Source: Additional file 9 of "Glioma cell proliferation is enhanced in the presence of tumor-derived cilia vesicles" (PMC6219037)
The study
The authors ask how primary cilia contribute to glioblastoma (GBM). They made patient-derived human GBM lines that stably express a GFP-tagged cilium protein, so that cilia can be followed in live, proliferating cells.

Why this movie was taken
It is one of a set of time-lapse recordings describing the cilia of these lines. The cells are clone C6 of the L0 line (from a 43-year-old man), carrying full-length mouse Arl13b:GFP inserted by piggyBac; no drug treatment is stated. Green is Arl13b:GFP, a membrane-bound GTPase that marks the primary cilium. No nuclear dye is mentioned for this movie. Single panel, widefield epifluorescence, 40x air objective, adherent cells on glass at 37 °C and 5% CO2. One image every 10 min, 2.5 s exposure; the caption says over 20 h, but the file has 100 frames (about 16.5 h at that interval), so the exact span is unsure. No clock is printed. Scale bar 5 µm.

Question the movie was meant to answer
How do the form and position of the Arl13b:GFP-labelled cilium behave over many hours in a live GBM cell?

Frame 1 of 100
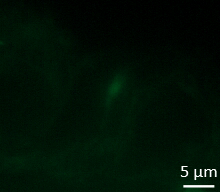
The primary cilium is a single, usually non-motile antenna that a cell builds on its mother centriole: a microtubule axoneme, assembled by intraflagellar transport, sheathed in membrane with its own set of receptors and lipids. Arl13b, a palmitoylated GTPase, is concentrated in that sheath and supports ciliary protein traffic and Hedgehog signalling, so Arl13b:GFP outlines the ciliary membrane rather than the axoneme. In cycling cells, cilia are generally assembled in G1/G0 and lost before or around mitosis. Glioblastoma cells keep dividing and moving, so the recording asks whether one cilium holds its length, shape and place for hours, or bends, sheds membrane, shortens or disappears. Overexpressed Arl13b can itself lengthen cilia in other cells, a caution for reading length here.

At the start, the cell appears to be ciliated: Arl13b:GFP is concentrated in one tapered rod, roughly 4–6 µm long, far above the weak signal around it. Its soft edges suggest that it lies partly out of the focal plane or tilted, so this length is only approximate. The faint haze is probably reporter in other membranes and cytoplasm of this cell and its neighbours; the darker rounded areas beside the rod may be nuclei, but nothing labels them. Which end holds the basal body cannot be told.

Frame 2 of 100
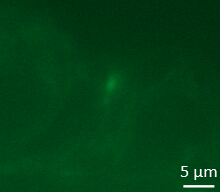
The cell keeps its cilium over these 10 minutes, and the cilium has changed little beyond a slight shift and perhaps a change of tilt. Arl13b:GFP was already gathered in a bright part with a dimmer extension from one end; that bright part now looks more compact, about 2 µm long against 2.5–3 µm, and has moved by a little under 1 µm. A cilium pivoting at its base, so that more of it points along the viewing axis, would look shorter and brighter in this way. Cell movement carrying the basal body, or a small focus shift, could do the same, and the whole cilium is still blurred.

True shortening is not shown: the dim extension still reaches about as far as before, leaving an overall length of 5.5–6 µm, and ciliary resorption commonly takes tens of minutes to hours in other cells. Nor has the cell made more reporter, because the rise in signal also covers the nearly empty area beyond the cells, which points to illumination or display scaling.

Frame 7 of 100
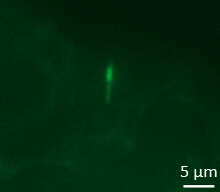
The cell holds its cilium over these 50 minutes, and the cilium now lies almost flat in the focal plane, showing two distinct parts: a thicker, Arl13b:GFP-rich segment about 2.5–3 µm long and a thinner, dimmer shaft of about the same length or slightly more. This pattern persists while the cilium pivots and sharpens, so the compact spot I put down to tilt was probably this segment, blurred. It may be a stretch with extra membrane or more Arl13b, perhaps a swollen tip loaded by overexpression; two overlapping structures are also possible. Neither end stays clearly anchored, so the base is still unidentified.

Most of the pivoting comes early: the cilium swings by roughly 25° in the first 10 minutes, then rocks by only about 5–10° between successive images, with a slight bend where the two parts meet. The bright segment shifts by about 1.5 µm and the thin end by about 1 µm. Cytoskeletal pulling on the basal body or cell movement could cause this; ten-minute sampling cannot show beating. The projected length, about 6–6.5 µm, argues against resorption, but better focus may explain the apparent gain.

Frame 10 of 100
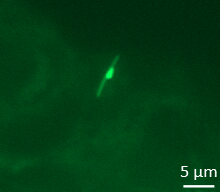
The ciliary membrane reorganises over these 30 minutes: its Arl13b:GFP-rich segment becomes a bulge partway along the shaft. At first this segment still occupies one end as the cilium pivots about 25° within 10 minutes. The swing then nearly stops, and the segment condenses from about 3 to 2 µm and bulges to one side, with thin shaft now visible on both sides. My swollen-tip suggestion therefore no longer fits.

Membrane may have gathered into a varicosity, possibly an early stage of vesicle budding, but nothing is released. Intraflagellar trains usually cross a cilium this long in seconds, so a bulge lasting tens of minutes is not a single train. Two partly overlapping cilia remain possible, though simple overlap poorly explains the bulge's width and brightness.

The overall length rises to about 7–7.5 µm, mostly at the newly exposed end. This could be growth of the cilium, redistribution of membrane or flattening into focus. The base remains unidentified.

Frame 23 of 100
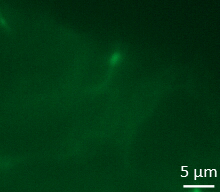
The cell stays ciliated for these roughly 130 minutes, but the Arl13b:GFP-rich segment repeatedly changes its place along the cilium. It is at one end within 10 minutes, back partway along 20 minutes later, then nearer the end, partway again an hour after the start, and at the end for the last 50 minutes. One of these shifts moves it by more than 3 µm between successive images. Projected length stays near 7–8.5 µm, so this is not stepwise growth. The reversals weaken my idea of an early bud, and I ruled out a swollen tip too soon. A mobile membrane varicosity fits: in fibroblasts, ciliary swellings can travel toward the tip before scission, and travel in both directions when the actin nucleator ARP2/3 is inhibited (PMC6251972). Two cilia, a short bright one shifting beside a longer one, remain possible, and the return of the sideways bulge makes this more plausible. A cilium bent in depth could also hide its thin far part at times.

The shaft swings back and forth by up to about 40° and finally curves, so it is flexible, probably pushed by cell movement or fluid. Its final dimming comes with blur, so it has probably left focus; resorption is not shown. New Arl13b:GFP signals at the margins are probably neighbours' cilia.

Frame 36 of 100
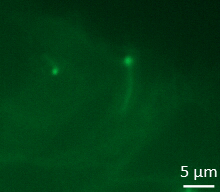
The cell's cilium persists and for these roughly 130 minutes takes a steadier form: the Arl13b:GFP-rich part stays at one end and rounds from an oval into a compact bulb, while the bent shaft gradually straightens. Their remaining joined as the shaft swings favours one cilium with a bulbous end over two shifting cilia. The thin end sweeps about 6 µm, the bulb only about 2 µm, so the bulb end could be anchored, but nothing marks the basal body. Length along the curve rises from about 7 to 9.5 µm, then reads about 8.5 µm; real growth is possible, but the shaft sharpens, then blurs. Its recovery confirms that the earlier dimming was not resorption.

A second cilium, probably a neighbour's, comes in from the margin and travels about 11–12 µm in two hours, approaching the first, presumably carried by cell migration. It too has a bright segment and a thin shaft, which fold sharply together, then dim along with the first cilium, suggesting focus loss. The shared pattern may reflect Arl13b overexpression.

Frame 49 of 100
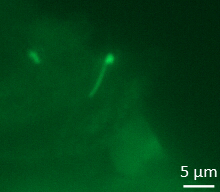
The cell keeps its cilium for these roughly 130 minutes, but the shaft probably shortens while the bulb remains. Measured from the bulb, the cilium falls fairly steadily from about 8.5–9 to 7 µm, mostly after the first 40 minutes. The shaft is sharp along its whole length at the end, so tilt cannot easily explain the loss. Partial axoneme disassembly or membrane drawn into the bulb would fit; no fragment is seen leaving.

The thin end travels about 6 µm and the bulb 3 µm, still compatible with a base at the bulb. The second cilium, now a short rod of about 2.5 µm, moves the same way and ends at almost its starting distance from the first. Adherent cells moving together could do this, though stage drift could contribute.

Alongside, a neighbour's thin margin withdraws in the last hour and a brighter, compact cell region appears. Retraction and thickening during migration are likely; mitotic rounding is not established.

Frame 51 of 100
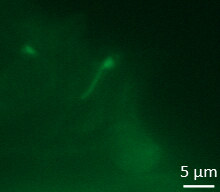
The cell keeps its cilium over these 20 minutes, and the shortening pauses: from bulb to thin end it remains about 7 µm. Continuous resorption is therefore not supported, although this interval is too short to rule out a slow loss.

The cilium is still being bent. The thin end moves about 1.3 µm and the bulb about 0.7 µm. Most of the roughly 10° pivot comes in the second 10 minutes, when the shaft takes on a slight S-shape. Cell movement or fluid probably deflects a flexible axoneme. The bulb looks less compact, with a faint shoulder beyond it; this could be membrane spreading or blur, and no vesicle separates. Arl13b:GFP signal falls, but so does the near-empty background, so protein loss is not shown.

The second cilium rotates and moves about 1 µm farther from the first, so stage drift alone cannot explain this motion. The nearby compact cell region looks rounder but softer-edged; mitotic rounding remains unestablished.

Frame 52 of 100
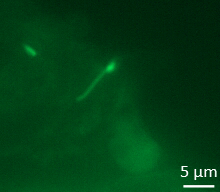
The cell keeps its cilium at essentially the same length over these 10 minutes, so the pause in shortening continues. From bulb to thin end it reads about 7.5 µm against 7 µm, but both cilia have sharpened together, so better focus could explain this small gain. Arl13b:GFP also brightens along with the near-empty background, so added protein is not shown.

The bulb now looks compact again and tapers into a faint extension beyond it. Blur therefore explains its earlier looser look better than membrane spreading, and the bulb may sit just short of the cilium's end rather than capping it. No vesicle separates.

The shaft pivots by about 8° and straightens, except for a bend near its thin end. Both ends shift about 0.7 µm, which gives no support for a base fixed at the bulb. The second cilium, a crisp 2.5 µm rod, barely moves, so local cell movement or fluid is likelier than stage drift. The compact cell region keeps its tapered shape, with no clear sign of mitotic rounding.

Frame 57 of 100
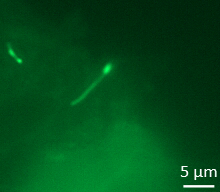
The cell keeps its cilium for these 50 minutes, with no return to shortening. From bulb to thin end it goes from about 7.5 to 8 µm within 30 minutes, then holds, so resorption looks unlikely for now. The gain is small enough to come from tilt or the partial straightening of the bent thin end. The shaft pivots only about 5° and swings back; the bulb stays compact at its end and sheds nothing visible.

The second cilium is more active. It drifts about 2.5 µm farther away, over half of this in one 10-minute step, while curving and extending from 2.5 to roughly 3.5 µm as a dim end comes into view. Its Arl13b:GFP peaks change place between images, so its membrane may also carry mobile varicosities, although tilt could contribute.

The compact neighbouring region narrows to about 6 µm, too small for a typical whole rounded GBM cell, so a lobe or bleb is likelier. A broad, defocused glow then replaces it, probably a thick cell body moving in; mitosis remains unproven.

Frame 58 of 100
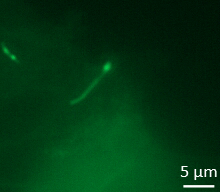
The cell keeps its long cilium almost unchanged over these 10 minutes: it still measures about 8 µm from bulb to thin end, with both ends displaced by less than 0.5 µm. The bulb looks slightly rounder and the shaft curves a little more near its thin end, consistent with a flexible axoneme under a weak push. There is no sign of resorption or membrane shedding.

The second cilium is carried about 1 µm farther away, probably by its own cell, since the first barely moves. Its two Arl13b:GFP peaks persist, but the one nearer the first cilium, previously at the end, now lies about 1 µm short of it, with a thin, dim tip beyond. This modestly supports mobile membrane varicosities, although a tip tilting into focus could look the same.

The neighbouring cell body's rounded outline softens and dims. Arl13b:GFP falls almost everywhere, including near-empty areas, so illumination or scaling is likelier than protein loss. The softened outline could reflect cell movement or defocus; neither blebbing nor mitosis is shown.

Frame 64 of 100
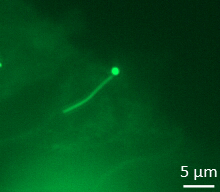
The cell now shows its longest cilium so far, though how much of this is growth is unclear. From bulb to thin end it rises from about 8 to 9.5 µm in 20 minutes, jumps to over 11 µm in the next 10, holds for 20, then reads about 11 µm. Axoneme extension is possible, but the jump is fast and the bulb sharpens with it, so a tilted cilium lying flatter probably explains part of it. My claim that tilt could not easily explain the earlier shortening was too firm.

Its Arl13b:GFP-rich bulb rounds into a crisp sphere capping the end and brightens while the background does not, suggesting sharper focus, membrane compaction or both. The adjoining shaft dims temporarily like a narrow neck, but the bulb remains attached and no vesicle is shed. While the bulb is crisp, the thin end broadens, doubling in width in one image: a free end swaying during the exposure would do this, but so would that end lying outside focus, so the base remains unidentified.

The second cilium is carried almost out of view, so its disappearance is not resorption. The neighbouring cell's broad glow gives way to fine texture and a curved margin, consistent with flattening or a focus shift.

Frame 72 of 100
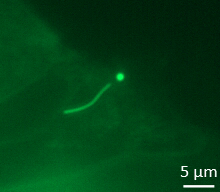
The cilium has probably begun to pinch off its Arl13b:GFP-rich bulb, though detachment is not proven. The bulb and shaft stay joined for about 30 minutes, mostly in softer focus. Their link then fades, and a dark gap of just over 1 µm opens within 10 minutes and persists for 30 more, with both parts sharp. The bulb keeps its distance and alignment as it moves about 1 µm. A free particle this small would usually diffuse away, so a membrane tether too thin or dim to see, or adhesion, probably holds it. In other cells, actin-driven scission releases ciliary tips; actin is not labelled here.

The thin end barely moves while the shaft's bend deepens, so my idea of a base at the bulb now looks wrong: the bulb is more likely the tip. The shaft, now about 9 µm, persists; overall span stays near 11 µm, so the cilium is not collapsing.

The neighbour's thin margin advances about 3–4 µm in the last 40 minutes, probably a spreading lamella. The second cilium briefly reappears at the margin.

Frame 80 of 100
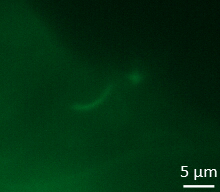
The cilium probably completes separation of its Arl13b:GFP-rich bulb from the shaft. The space between them widens for about 50 minutes, from just over 1 µm to roughly 3.5 µm, then holds for the last 30. The bulb moves outward by about 2.5 µm without drawing the facing shaft end along, so the two are no longer rigidly coupled.

For two images, late in the interval, a faint thread 3–4 µm long projects from the bulb's outer side, away from the shaft, and changes direction between them. The bulb may therefore carry a thin stretch of ciliary membrane, like the one that lay beyond the bright segment in the first three hours, so the separated piece could be more than a round vesicle. A membrane strand holding the bulb to a nearby cell surface, or that cell's own thin protrusion, would look similar. Slow travel and such a hold leave full release unproven.

The remaining shaft relaxes from a slight S-shape into a single arc. It shortens from about 9 to 8 µm over the first hour while still sharp, so blur does not explain this; modest trimming at its ends or tilt could. Neither end stays fixed: the thin end wanders by about 1–1.5 µm, and the facing end draws back by about 1 µm before blurring. My case for a base at the thin end is therefore weaker. The final dimming reflects defocus and a darker field.

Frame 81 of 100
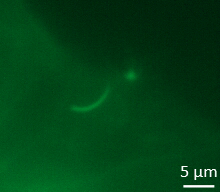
The cell keeps its cilium over these 10 minutes, and the Arl13b:GFP-rich bulb stays apart from it without drifting farther off. The bulb moves about 0.8 µm, and the facing shaft end shifts about 0.6 µm with a partly shared sideways component, so the gap remains near 3.5 µm. An unseen membrane tether could couple them loosely, but attachment of the bulb to a moving cell surface, or shared fluid flow, would look the same. Full release is still unproven.

The shaft bends into a tighter arc while its thin end hardly moves, which modestly restores the case for a base at that end. Its length along the curve reads about 7–8 µm. Most of the shaft is now sharper, but the facing end fades gradually and may tilt out of focus, so further shortening is not established. Arl13b:GFP brightens along with the background, so added protein is not shown.

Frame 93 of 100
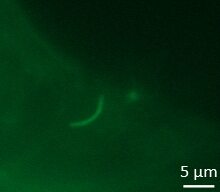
The cell keeps its shaft at about 7.5 µm along the curve through these two hours, even when both ends are sharp around the middle of the interval. This stable length argues against continuing resorption after the bulb separated. The shaft bends into a nearly symmetrical U, then its thin end swings about 2 µm within a single 10-minute step and that half straightens, leaving a J shape. A flexible axoneme pushed by cell movement or fluid would do this.

The Arl13b:GFP-rich bulb drifts further from the facing shaft end, its gap growing from about 3.5 to nearly 5 µm, then closing to about 4 µm. No thread links it to the shaft even when the bulb is a crisp sphere, which strengthens the case for full release, with the bulb probably held on a cell surface. Its later dimming comes with blur and is not evidence of breakdown.

The facing end stays nearly still during the thin end's swing, so my renewed case for a base at the thin end is weak again.

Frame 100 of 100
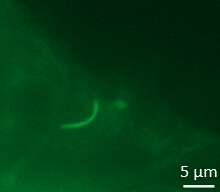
The cell keeps its cilium to the end, with the shaft still about 7.5–8 µm along its curve and sharp over most of its length after 70 minutes. Apart from the roughly 1 µm lost in the first hour after the gap opened, losing the bulb led to no visible resorption. The shaft tightens into a J and is carried about 1–1.5 µm at both ends. This points to motion of the whole cell or basal body as well as flexing, so the base remains unidentified.

The Arl13b:GFP-rich bulb moves about 2.4 µm, partly with the shaft but farther, so the gap narrows from about 4 to 3 µm, mostly in the last 20–30 minutes. It also changes from round to oval, which deformation or defocus could explain. The faint signal between them is diffuse, forms no distinct thread and matches the level on the adjoining cell side, so underlying cell membrane is likelier than a tether. A bulb held on a moving cell surface fits best, though a tether too thin to see is not excluded. The neighbour's thin margin recedes slightly and shows fine streaks, consistent with such surface movement.

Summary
A primary cilium is a microtubule axoneme grown from a basal body and sheathed in specialised membrane, which Arl13b:GFP outlines here. The cell kept one main cilium throughout, about 16.5 h at the stated interval. Over the first 3 h, an Arl13b-rich segment moved back and forth along the cilium, once by more than 3 µm in 10 minutes, while the shaft pivoted and bent. By 5.8 h this segment had become a compact bulb at one end. The length from bulb to thin end read about 8.5–9 µm, then 7 µm at 8 h and over 11 µm around 10 h, though tilt and focus probably explain part of this. At about 11.3 h a gap opened between bulb and shaft; it widened to about 3.5 µm by 12.7 h and later varied between 3 and 5 µm. A faint thread briefly showed on the bulb's outer side around 12.7–12.8 h. The remaining shaft went from about 9 to 8 µm in the first hour or so after separation, then stayed near 7.5–8 µm and curved into a J by the end. A neighbour's cilium moved in, away and out of view, probably carried by its cell.

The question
The movie answers this partly. The cilium is persistent but changes form: it is flexible, repositions by several micrometres, gathers membrane or Arl13b into a bulb, and probably sheds it. Frame 1 shows the blurred starting cilium, 23 the bent shaft with its rich end, 52 the bulb joined to a straight shaft, 72 the separated bulb, and 100 the curved shaft that remains. Neither complete resorption nor division of this cell is seen. Sampling every 10 minutes in one focal plane leaves true length changes uncertain, and without a basal body marker the base and ciliary movement relative to the cell cannot be defined. In two sister recordings of these lines the bulb sits at a cilium's tip and separates in the same way, which supports reading it as the tip here. This is one cilium.

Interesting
1. The Arl13b-rich bulb separates but stays nearby for about 5 h. It could be a shed ciliary vesicle held on a cell surface or by an unseen tether; the brief thread on its outer side suggests that it may instead be a short ciliary fragment with a thin end. In a sister recording a separated bulb lingers for over an hour after its shaft has retracted far away, so lingering does not require a tether to the shaft. Separation is likely; full release is uncertain. Fast 3D imaging with membrane and axoneme markers, plus an actin reporter and inhibitors, would test this.

2. The shaft loses about 1 µm around the time of separation, then persists without clear resorption. Tip loss may therefore trim membrane without committing the cell to disassembly; in other cells, tip scission has been reported both before cilium loss and during cilium assembly (PMC6699714). Confidence is moderate for persistence and low for its meaning. A cell-cycle reporter and longer recordings would help.

3. The bright segment shifts along the cilium for hours before settling at one end, and the neighbour's cilium also has shifting bright peaks. This suggests mobile membrane varicosities, perhaps caused by Arl13b overexpression. In fibroblasts, swellings move toward the tip before some scissions, and travel both ways when ARP2/3 is inhibited (PMC6251972), so actin control is another candidate. Confidence is low to moderate, since overlap and tilt can mimic it. Compare endogenously tagged or low-expression lines, a second ciliary membrane marker, and electron microscopy of the same cilia.

